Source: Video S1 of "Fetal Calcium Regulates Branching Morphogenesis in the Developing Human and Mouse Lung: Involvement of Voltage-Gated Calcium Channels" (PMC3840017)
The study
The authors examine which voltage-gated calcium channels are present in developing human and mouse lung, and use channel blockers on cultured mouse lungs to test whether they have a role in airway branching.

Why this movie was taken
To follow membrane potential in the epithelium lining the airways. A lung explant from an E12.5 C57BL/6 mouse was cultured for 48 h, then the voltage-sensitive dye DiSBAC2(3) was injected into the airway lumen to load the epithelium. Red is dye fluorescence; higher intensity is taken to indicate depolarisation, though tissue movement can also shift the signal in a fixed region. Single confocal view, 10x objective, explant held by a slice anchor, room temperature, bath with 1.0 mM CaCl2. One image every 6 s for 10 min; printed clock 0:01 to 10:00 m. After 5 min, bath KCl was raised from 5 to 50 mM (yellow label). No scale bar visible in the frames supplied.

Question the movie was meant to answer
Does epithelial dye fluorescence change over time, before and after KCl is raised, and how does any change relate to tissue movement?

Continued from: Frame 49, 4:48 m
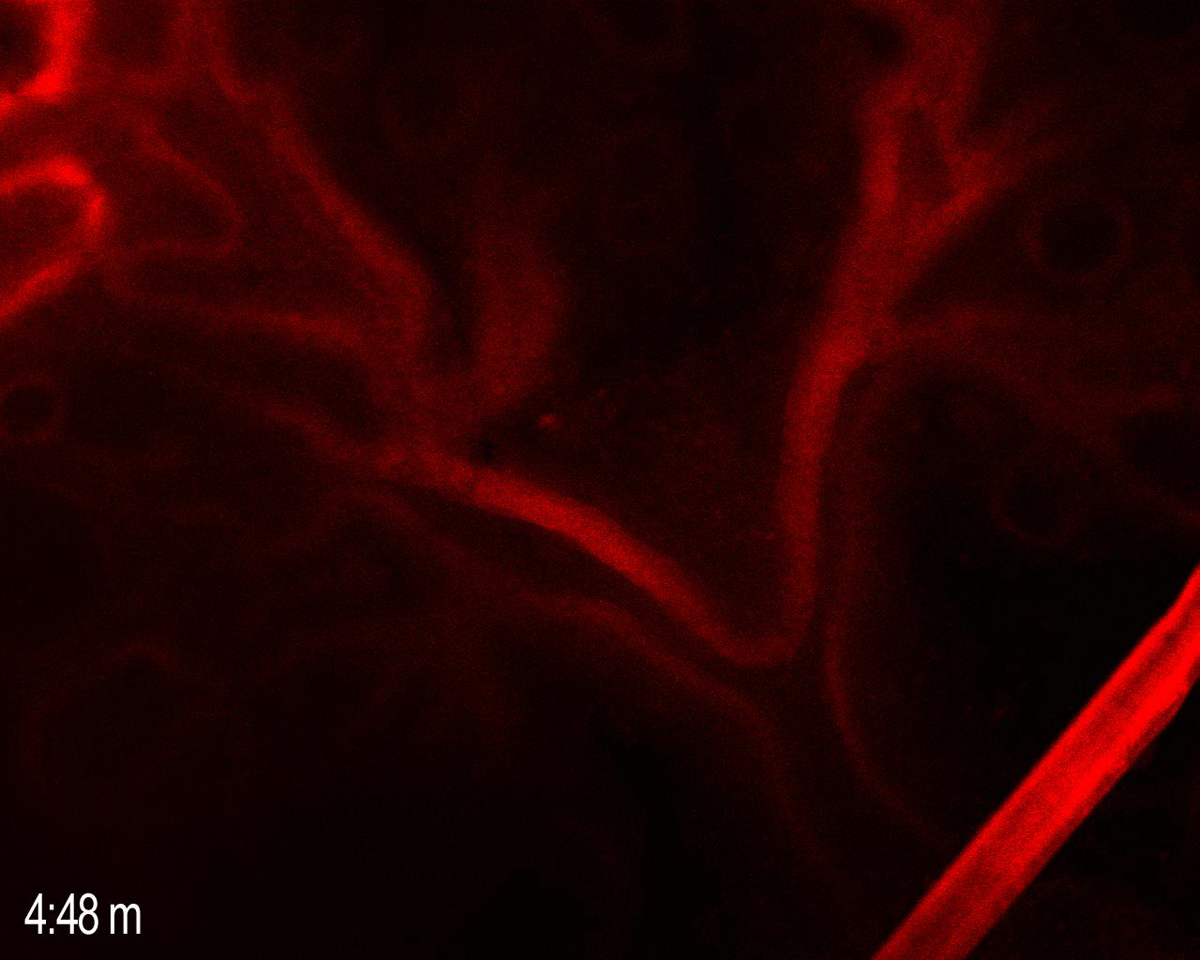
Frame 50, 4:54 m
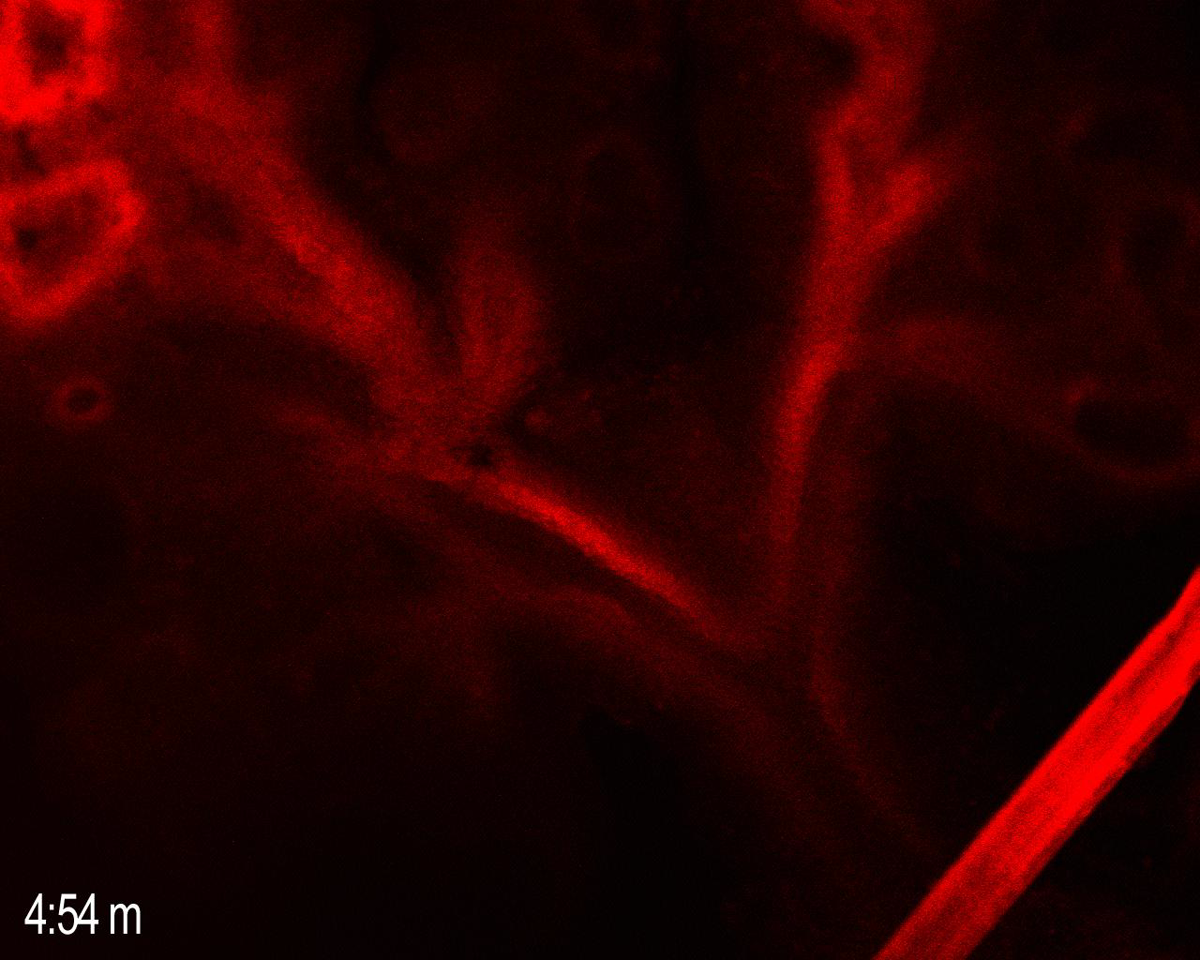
The airway's true state at 4:54 is probably not shown, because this image does not belong between 4:48 and the KCl switch. In every contraction so far the left bud has swelled and its wall thinned, and at 4:48 it is doing so again; here the bud is suddenly far inward, over a third smaller in radius, thick-walled and much brighter. The left loops and right-hand airway are also displaced well toward the central mesenchyme, and dye signal over the tissue as a whole is about a quarter higher. No earlier twitch moved the edges of the explant like this within 6 s.

The image is best read as one taken well into the 50 mM KCl exposure and placed out of order, although the KCl label is absent. It therefore says nothing about how the contraction under way at 4:48 developed, whether it was unusually strong, or whether the upper left branch closed after the trunk. Its high DiSBAC2(3) signal should not be counted as a depolarisation before KCl; the last reliable baseline image is 4:48.

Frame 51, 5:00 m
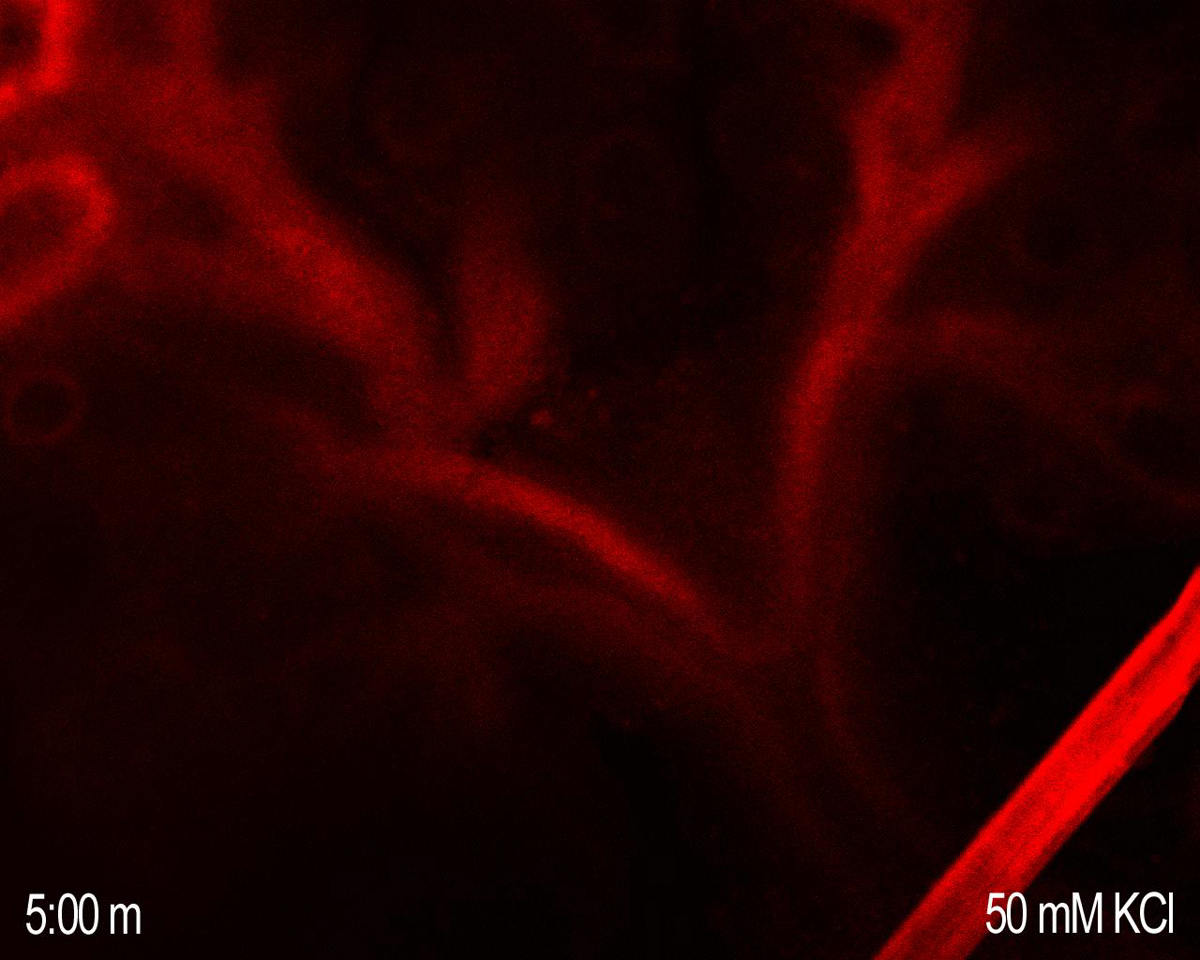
The airways are constricted as the 50 mM KCl label appears, and the constriction now includes the large upper left branch, which was wide open at 4:48. The branch beside the central mesenchyme remains shut. It closed by 4:48 and earlier closures reopened about 12 s later, so it may be contracting longer than usual, perhaps because KCl is depolarising muscle and sustaining calcium entry. Recruiting a branch that had missed the last twitch also suits a stimulus reaching all the muscle at once. One frame cannot establish this, and the exact time KCl reached the tissue is unknown.

The left bud is wider and thinner-walled than at 4:48 and lies slightly closer to the central mesenchyme, consistent with fluid squeezed into it from the closing upper left tubes. The anchor shifts very slightly and looks about 6% brighter, so adding KCl probably disturbed focus a little, and small brightness steps here are unreliable.

DiSBAC2(3) shows no immediate rise in the trunk epithelium, and the left loop dims. The upper left branch brightens as it closes, as in earlier contractions. Slow dye entry and potassium diffusion could delay a depolarisation signal.

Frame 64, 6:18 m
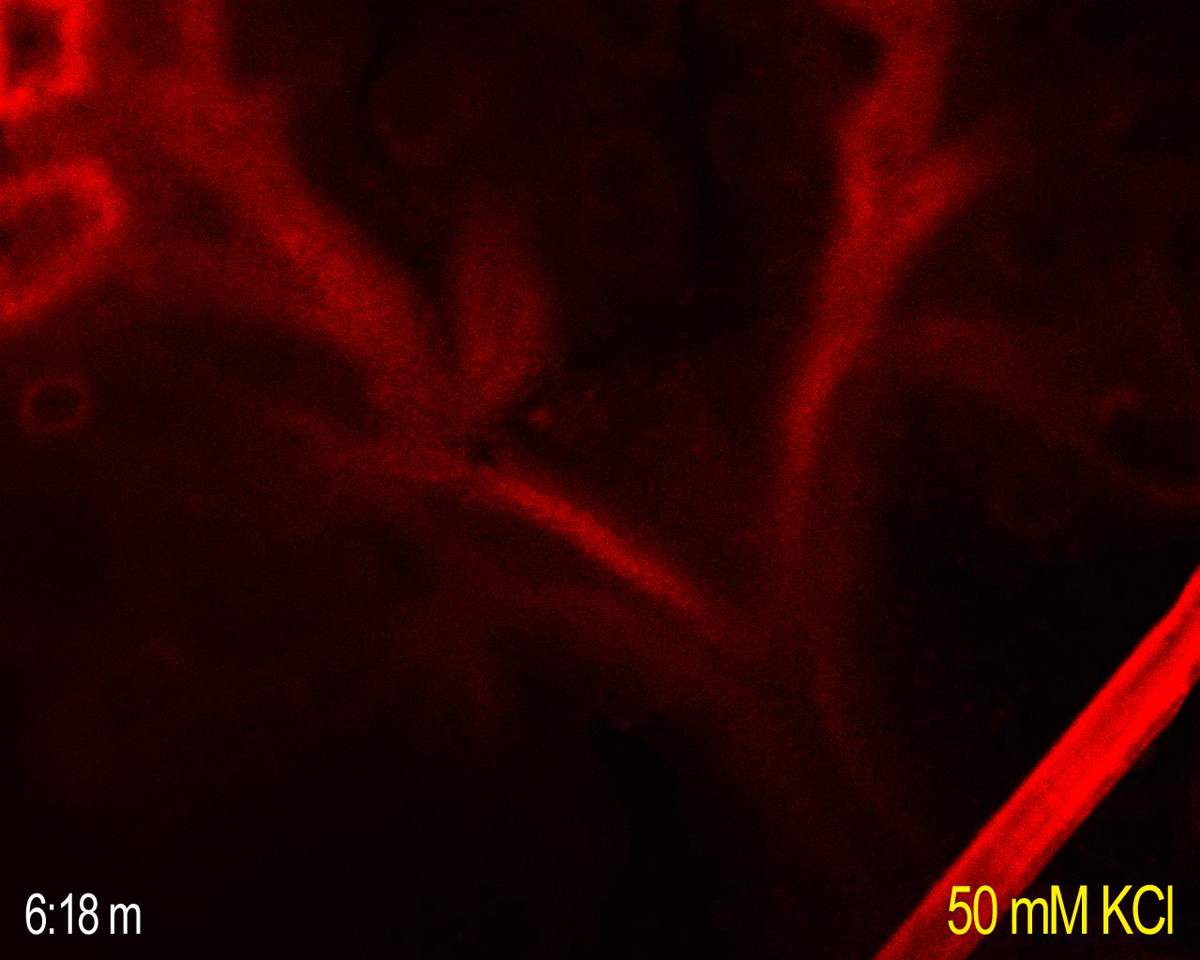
The airway muscle has switched from rhythmic twitching to a sustained contraction in 50 mM KCl. The branch beside the central mesenchyme and the right-hand airway stay closed throughout these 78 s, far longer than the earlier 12 s or so, and no relaxation is seen. This supports my 5:00 suspicion. High external potassium probably holds the muscle depolarised, maintaining calcium entry through voltage-gated channels and preventing the repolarisation that would allow another cycle, though muscle voltage and calcium are not measured.

The tissue also shortens slowly: the right-hand airway, upper left loops and left bud creep toward the central mesenchyme while its specks and the anchor stay put. The bud, at its widest at 5:00, loses about a fifth of its radius and its wall thickens, so continued filling with displaced fluid is unlikely here; constriction, fluid loss or a focal shift could explain it.

The left loops brighten slightly as they move and the bud wall gains about a quarter, but the trunk's left limb changes little and its lower right limb dims. DiSBAC2(3) therefore gives no clear evidence yet of tissue-wide epithelial depolarisation, although tissue movement could mask a modest rise.

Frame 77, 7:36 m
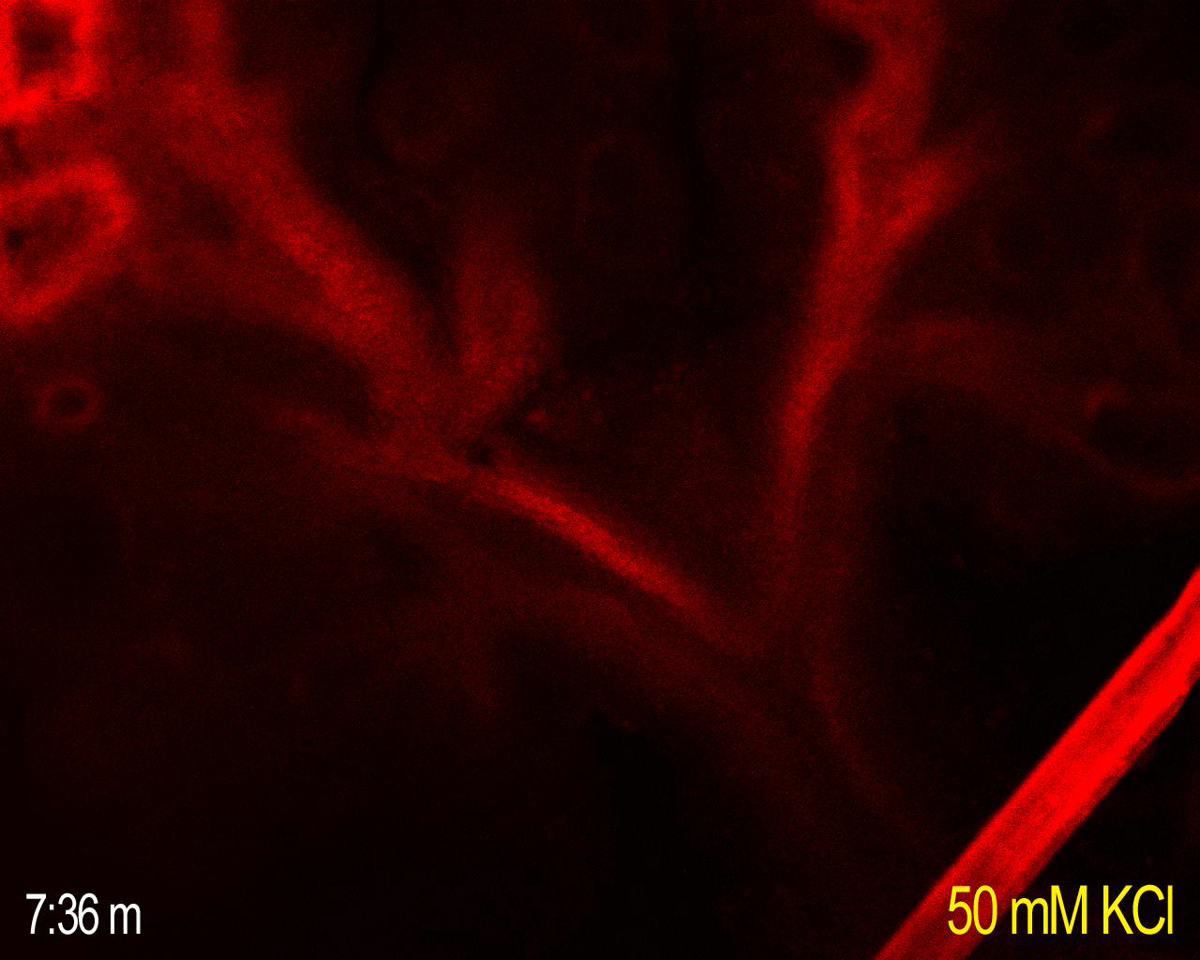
The airway muscle is still holding a sustained contraction in 50 mM KCl, more than two and a half minutes after the branches closed, with no sign of relaxation or a new twitch. If the muscle stays depolarised, channels that inactivate incompletely could keep admitting calcium, while calcium sensitisation of myosin could help hold tension; neither is measured.

Shortening continues as a slow, one-way creep. The right-hand fork and its side branch edge inward, the left loops and bud move toward the central mesenchyme, and the bud loses a further sixth of its radius. The anchor and central specks hardly move. Unless the added KCl was osmotically balanced, water loss could also shrink the tissue, but it would not readily explain the lost rhythm.

The epithelium's DiSBAC2(3) signal is now drifting upward. The trunk's left limb, the upper left branch, the branch beside the central mesenchyme and the right-hand branch point each brighten by roughly 3 to 10% from 6:18, including walls that barely move; the lower right limb changes least. A rise over minutes suits this slow dye, so epithelial depolarisation is plausible, but continuing compaction and slight focal change could produce part of it.

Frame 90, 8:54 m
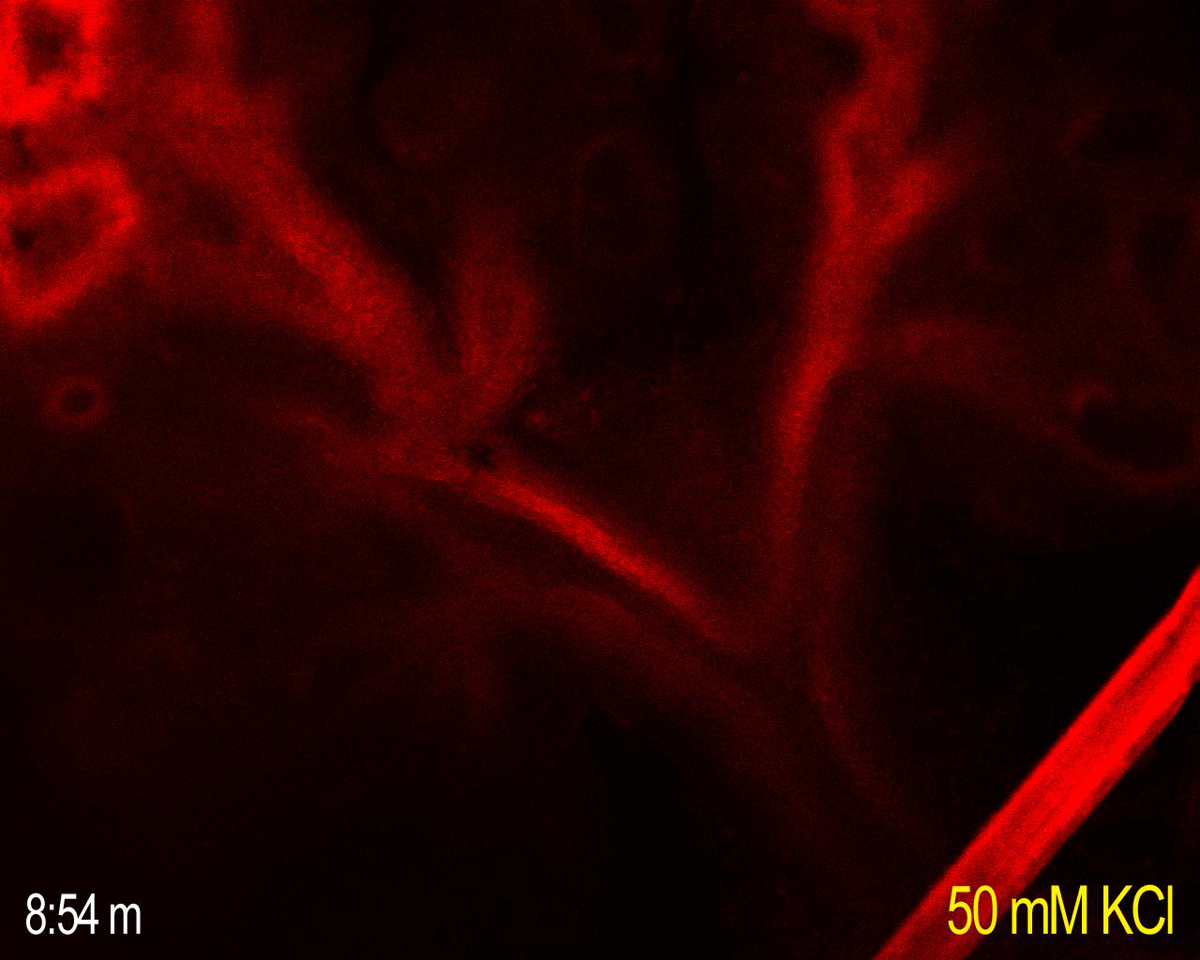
The airway muscle keeps up its sustained contraction in 50 mM KCl, now almost four minutes after the switch, with no twitch or general relaxation. The branch beside the central mesenchyme and the right-hand airway stay closed, while the right-hand fork and left bud creep further inward, so net shortening continues, but more slowly than just after the switch. The rounded sac at the far right also shifts inward but keeps an open lumen. In other fetal lungs, distal tips lack the muscle that wraps proximal tubes, so it is probably being pulled rather than squeezed shut, and could hold displaced fluid.

The trunk differs: a dark gap becomes clearer beneath its left limb and the fork's tip sharpens gradually. Fluid or slight local relaxation may be parting these walls, although a slow focal shift could explain both.

DiSBAC2(3) signal keeps climbing in the trunk. The left limb's wall peaks about 15% higher than at 7:36 while hardly moving, though its signal summed across the wall rises only about 6%, so sharpening accounts for much of that. The right-hand airway and bud wall rise by about 4 to 7%, and the upper left branch levels off. A slow, modest epithelial depolarisation would fit, but is not proven.

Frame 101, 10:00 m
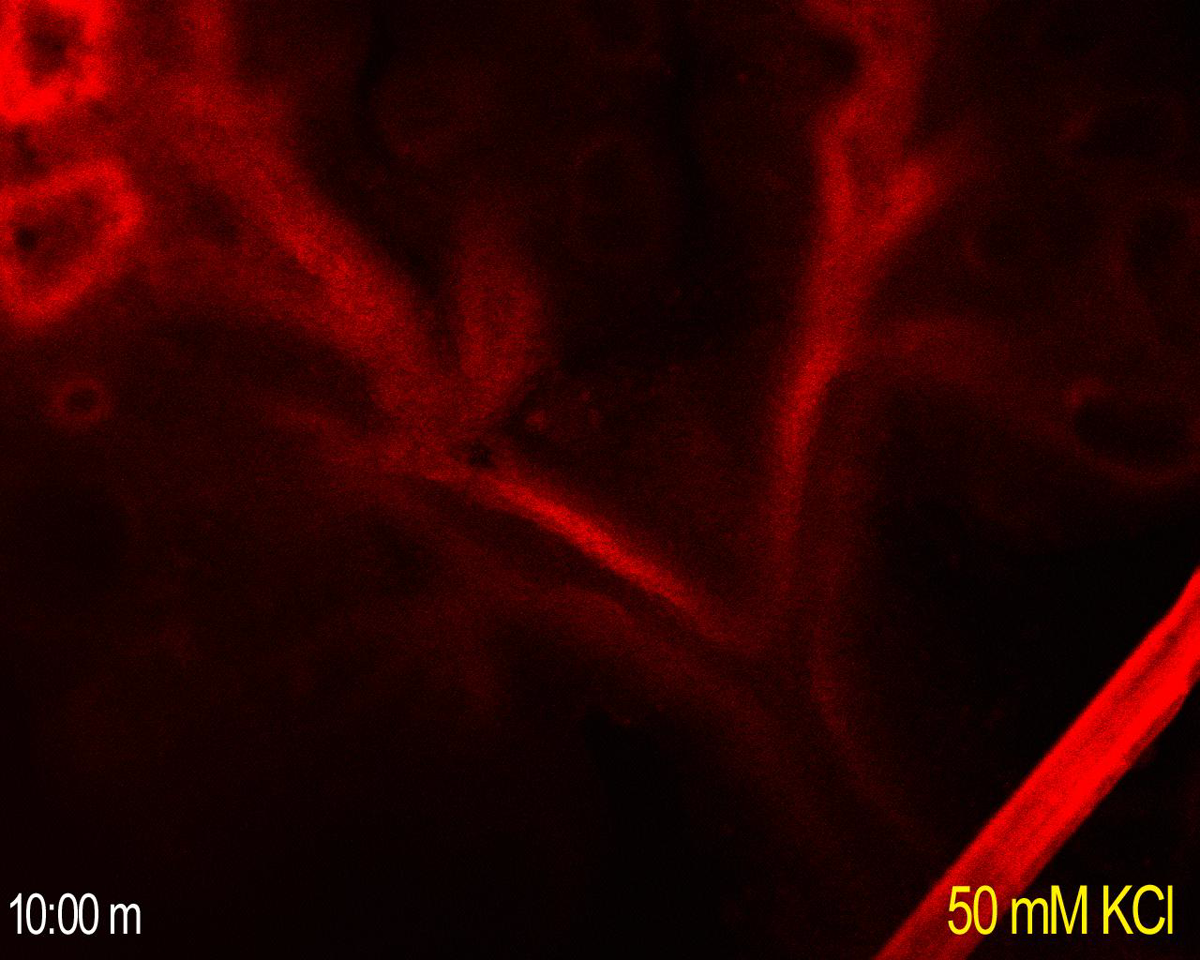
The airway muscle is still in sustained contraction as the movie ends, with no twitch or relaxation since the switch to 50 mM KCl. The branch beside the central mesenchyme and the right-hand airway stay closed; the left loop and bud edge inward only very slightly, so shortening has slowed greatly. The last three images exactly repeat those at 9:30 to 9:42, so the final 18 s add no observation and a true plateau is not shown. Continued depolarisation, with enough calcium entry to maintain tension, would explain this. Without calcium imaging, channel blockers or KCl washout, this movie cannot identify the calcium route or show that rhythm would recover.

The epithelium's DiSBAC2(3) signal is still rising slightly. By the last new image the trunk's left limb peaks about 25% above its level at 5:00 and about 17% above its level in contractions before KCl; summed across the wall, the gains are nearer 6 and 10%. Before KCl, signal rose and fell with wall shape; afterward a slow rise was added, even where walls barely moved, while the anchor's brightness stayed constant. Epithelial depolarisation is therefore plausible, but sharpening, compaction and continued dye uptake prevent proof.

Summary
Airway epithelium lines fluid-filled tubes; surrounding smooth muscle, unlabelled here, probably squeezes them. In 5 mM KCl the tubes twitched spontaneously: closures came at about 0:06, 0:36, 1:12, 1:48, 2:30, 3:30, 4:12 and 4:48, mostly 30 to 42 s apart. The branches usually reopened after about 12 s. The trunk often led closing and reopening, but at 2:48 to 3:06 the left and right sides acted out of step. In most contractions the small left bud swelled by about a quarter or more in radius, then shrank as the tubes reopened. By 4:48 twitches lasted longer, resting lumens were narrower, and the upper left branch no longer closed.

From the KCl label at 5:00 all these branches stayed shut, the rhythm stopped and the tissue crept inward, ever more slowly. High potassium probably holds muscle depolarised and calcium entering.

The 4:54 image is a late KCl image placed out of order, 9:12 probably is out of order too, and 9:48 to 10:00 exactly repeat 9:30 to 9:42.

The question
Dye fluorescence changes before KCl mainly with movement: epithelium thickens and brightens on contraction (0:36, 1:12, 1:48), then thins and dims on relaxation (0:48, 1:24, 2:00), while the stretched bud wall dims. Opposite changes in neighbouring walls at 2:48 also favour movement over tissue-wide voltage change.

After KCl a slow rise is added. Around the trunk, mean signal gains about 10% from 5:00 to 9:42, against about 2% between contracted states at 0:36 and 4:48. The left limb, which barely moves, peaks at about 17% above its contracted level before KCl, or 10% summed across the wall. The anchor brightens about 6% at the switch, then stays constant, so the later rise is not a change in illumination. Its pace suits a slow dye and epithelial depolarisation, but wall sharpening, compaction and continued dye uptake run alongside, so depolarisation is supported, not proven. Exclude 4:54 from any comparison.

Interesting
1. *Muscle regions can act separately.* At 2:48 the left branch closed while the right-hand branch point opened; at 4:48 the upper left branch stayed open while the rest closed. Several regions may pace themselves and couple imperfectly. The asynchrony is clear, the explanation moderately likely. Image muscle calcium in both sides, then cut the trunk between them.

2. *Fluid moves between tubes and bud.* The left bud swells as the tubes close and shrinks as they reopen. In models of fetal lung, contraction builds pressure ahead of the wave and elastic tissue returns the fluid more slowly (PMC4493131). Fluid shuttling is likely, though a focal shift could contribute. Track luminal beads in three dimensions. The trunk's roughly 6 s lead in reopening (0:42, 1:18, 1:54, 3:36) could be tested with the lumen vented.

3. *Fast closure, then slow creep.* Branches were already shut at 5:00, yet shortening continued for minutes; the bud, widest at 5:00, lost about 40% of its radius, while the far-right sac stayed open. Calcium sensitisation, fluid loss or osmotic shrinkage could contribute. The creep is clear, its cause uncertain. Test iso-osmotic KCl, L-type channel block, Rho-kinase inhibition and washout.

